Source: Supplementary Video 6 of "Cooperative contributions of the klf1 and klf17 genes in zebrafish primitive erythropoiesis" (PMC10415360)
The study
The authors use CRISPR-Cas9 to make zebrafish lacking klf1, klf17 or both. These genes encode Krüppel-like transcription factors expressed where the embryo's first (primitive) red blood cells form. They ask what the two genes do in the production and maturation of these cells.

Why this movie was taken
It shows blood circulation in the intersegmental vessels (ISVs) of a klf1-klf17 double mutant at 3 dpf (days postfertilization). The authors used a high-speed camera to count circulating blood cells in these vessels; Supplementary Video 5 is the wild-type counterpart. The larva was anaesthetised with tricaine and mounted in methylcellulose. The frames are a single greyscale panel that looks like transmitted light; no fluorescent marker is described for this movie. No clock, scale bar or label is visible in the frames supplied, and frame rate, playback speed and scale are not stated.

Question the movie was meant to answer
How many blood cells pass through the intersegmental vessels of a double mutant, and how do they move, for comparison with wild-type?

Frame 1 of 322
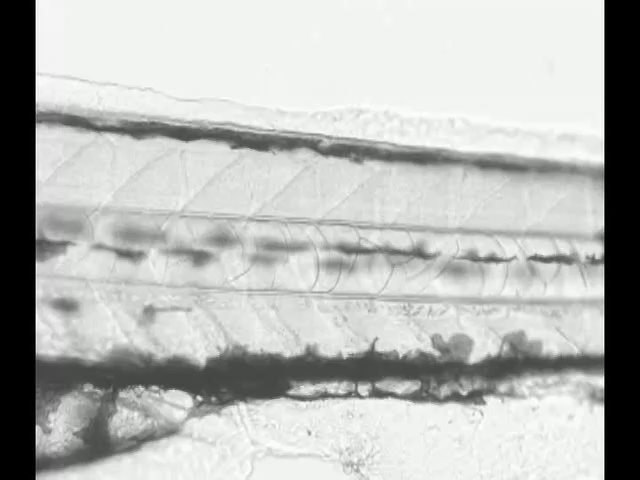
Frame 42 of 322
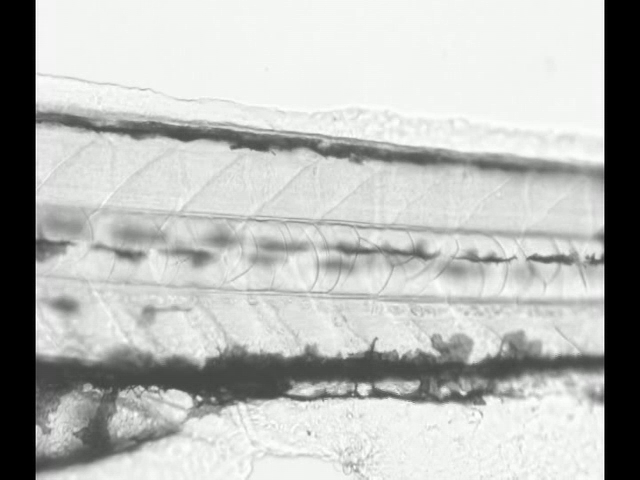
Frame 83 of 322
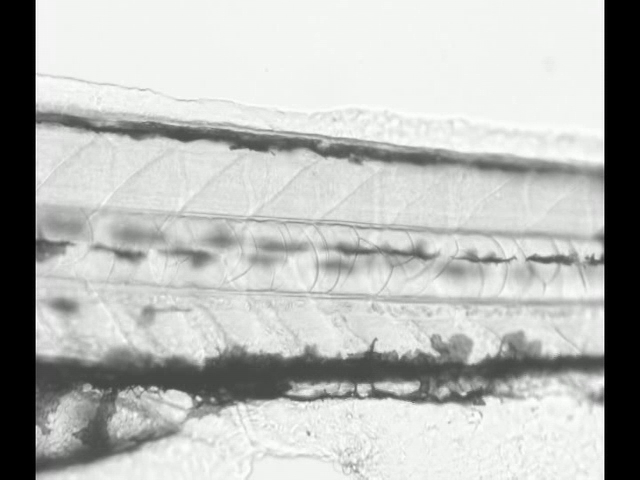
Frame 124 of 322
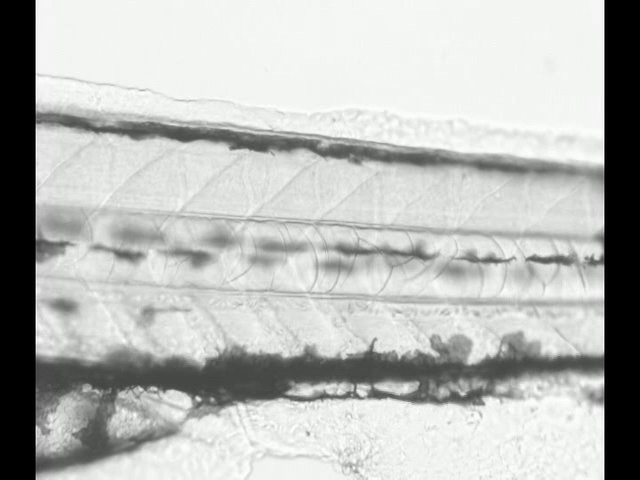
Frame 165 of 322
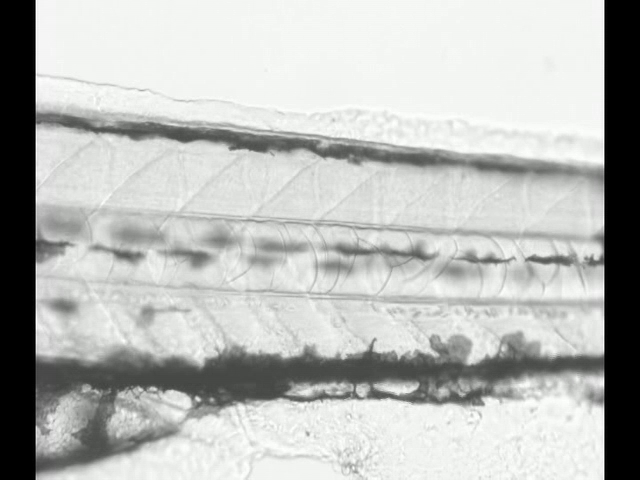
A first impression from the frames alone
Mutant aortic blood travels less far per heartbeat although the beat interval is almost normal. The aorta surges about every 12 frames for roughly 26 beats and its cells advance about two segment lengths per beat. My notes on the wild-type larva give at least three segment lengths at about 11 frames per beat. If frame rates match, the loss is mainly in advance per beat, not in rate. Reduced stroke volume, a wider aorta, a different trunk level, or tricaine could explain it. In other embryos lowered haematocrit left caudal artery flow normal [PMC10721208], so anaemia alone does not obviously predict it. A cardiac or vascular effect would be unexpected for two genes described here in primitive red cells. This is one larva of each kind.

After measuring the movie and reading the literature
Slower aortic flow in one anaemic mutant larva
In one double-mutant larva filmed at 3 days, blood cells in the main trunk artery travel roughly a third less far per heartbeat than in one wild-type larva, but with one fish of each kind, and no such slowing seen in the part of the heartbeat that could be measured in another mutant a day earlier, the movies cannot tie this to the genes.

The tests that would decide this cannot be run here: several matched larvae per genotype at 3 dpf, and a view of the heart. What can be measured is one double mutant (25 beat intervals) and one wild-type (32).

The distance aortic cells move per beat is a fair reading of flow and does not depend on the unstated frame rate. I straightened the aorta in Videos S6 and S5, correlated successive frames and folded by heartbeat. Behind x=330 the signal is well above a shuffled null. There the mutant advances 121-154 px per beat against 202-245 px, a ratio of 0.60-0.69, or roughly two intersegmental spacings against three. Beat intervals are 12.1 and 11.3 frames. Speed is lower at every phase. Further forward the fit is weak and some windows give a smaller loss (ratio 0.80), so the size is 20-40%. The first reader's observation is confirmed.

Simple geometry does not explain it. Fig. S3 marks the urogenital opening at nearly the same level in both fields. The moving-cell band is no wider in the mutant and speed is nearly flat across it, although vessel walls were not measured.

Whether the genes cause it is untested. At 48 hpf, one fish per genotype, end-diastolic displacement is 6-7 px/frame in wild-type, 10-11 in klf1, 5-6 in klf17 and 12.5-14 in the double mutant. The double mutant is thus not slow in diastole; scaled by beat interval it exceeds wild-type and klf17 but about equals klf1. This is a limited counter-example. Systole could not be tracked in the controls, possibly because it was faster there, so total advance at 48 hpf might still be lower in the mutant. The twofold spread among the three controls is also a spread between genotypes, not a clean measure of wild-type variation.

Published anaemic larvae do not predict slowing: flow was independent of haematocrit in gata1 morphants (PMC10721208) and faster on day 5 in tr265 (PMC2719798).

My best guess, by inference, is a difference between two individual larvae (about 60%). Lower stroke volume secondary to anaemia or condition is about 20%, and a direct cardiac or vascular role of klf1/klf17 about 5%. The source paper reports only ISV cell numbers. What is left as new is one larva's lower aortic advance per beat. The authors' six wild-type and five mutant recordings behind Fig. S3 might already settle whether it holds for the genotype.

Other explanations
1. Lower stroke volume in double mutants, as a consequence of anaemia or poor condition, present by 3 dpf: about 20%. For: lower flow at every phase with nearly normal rate, no wider aorta. Against: n=1; heart not filmed; other anaemic zebrafish larvae keep or raise flow; tr265 fish slow only from day 21.
2. Direct cardiac or endothelial role of klf1/klf17: about 5%. For: a mouse paper reports KLF1 in cardiomyocytes and cites klf1 as a cardiomyogenic trigger in zebrafish. Against: in that paper knockout has minimal effect on normal heart development.
3. Different trunk level: unlikely; openings level to about 0.3 segment.
4. Wider mutant aorta with equal volume flow: not supported; the moving-cell band is the same or narrower, though walls were not measured.
5. Different frame rate or playback: cannot alter advance per beat; could alter the 7% beat difference.
6. Different pixel scale: similar ISV spacing limits this to a few per cent; mutant panel B has no bar of its own.
7. Lower viscosity from low haematocrit: predicts equal or faster flow, the wrong direction at 3 dpf.
8. Correlation locking onto static texture: ridge is separate from zero lag and far above null for x>330; not excluded in anterior windows.
Remaining about 15%: unknown or a mixture.

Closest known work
Nearest: PMC10721208 (opened): gata1 and control morphants at 53-57 hpf, n=15; caudal-artery flow rate and heart rate independent of haematocrit (p=0.86, 0.44). Same: low red cell number, trunk artery flow. Differs: flow maintained; other gene and stage.
PMC2719798 (opened): tr265 band3 anaemia; red cell flow faster on day 5 (its legend says day 4), slower from day 21. Opposite sign in larvae. band3 is also a gene examined in the source paper.
PMC9251365 (opened): wild-type dorsal aorta speeds at 2-6 dpf by trunk position; I did not extract its between-fish spread.
PMC12140325 (opened): KLF1 in mouse cardiomyocytes; no larval flow.
PMC6763433 (opened): klf17 single mutant; no flow measurement in the passages returned.
PMC10415360: source.
Left as new: only that one klf1-klf17 larva at 3 dpf had lower aortic advance per beat than one wild-type larva.

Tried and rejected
Wall-layer bias, by offset-resolved velocity: none large enough. Wider aorta, by motion band: no. Time-shuffled null: passed for x>330. Repeated frames: only the first frame difference is small in each movie; codec jumps every 30 frames in the mutant. Viterbi tracking of anterior windows lost systole, so those values in a check are not used. Full advance per beat at 48 hpf failed: controls lose correlation in systole. My first statement that the double mutant is the fastest of four at 48 hpf is narrowed: per beat it is about equal to klf1 in the longer window. Search for the zebrafish klf1 cardiac paper did not retrieve it.

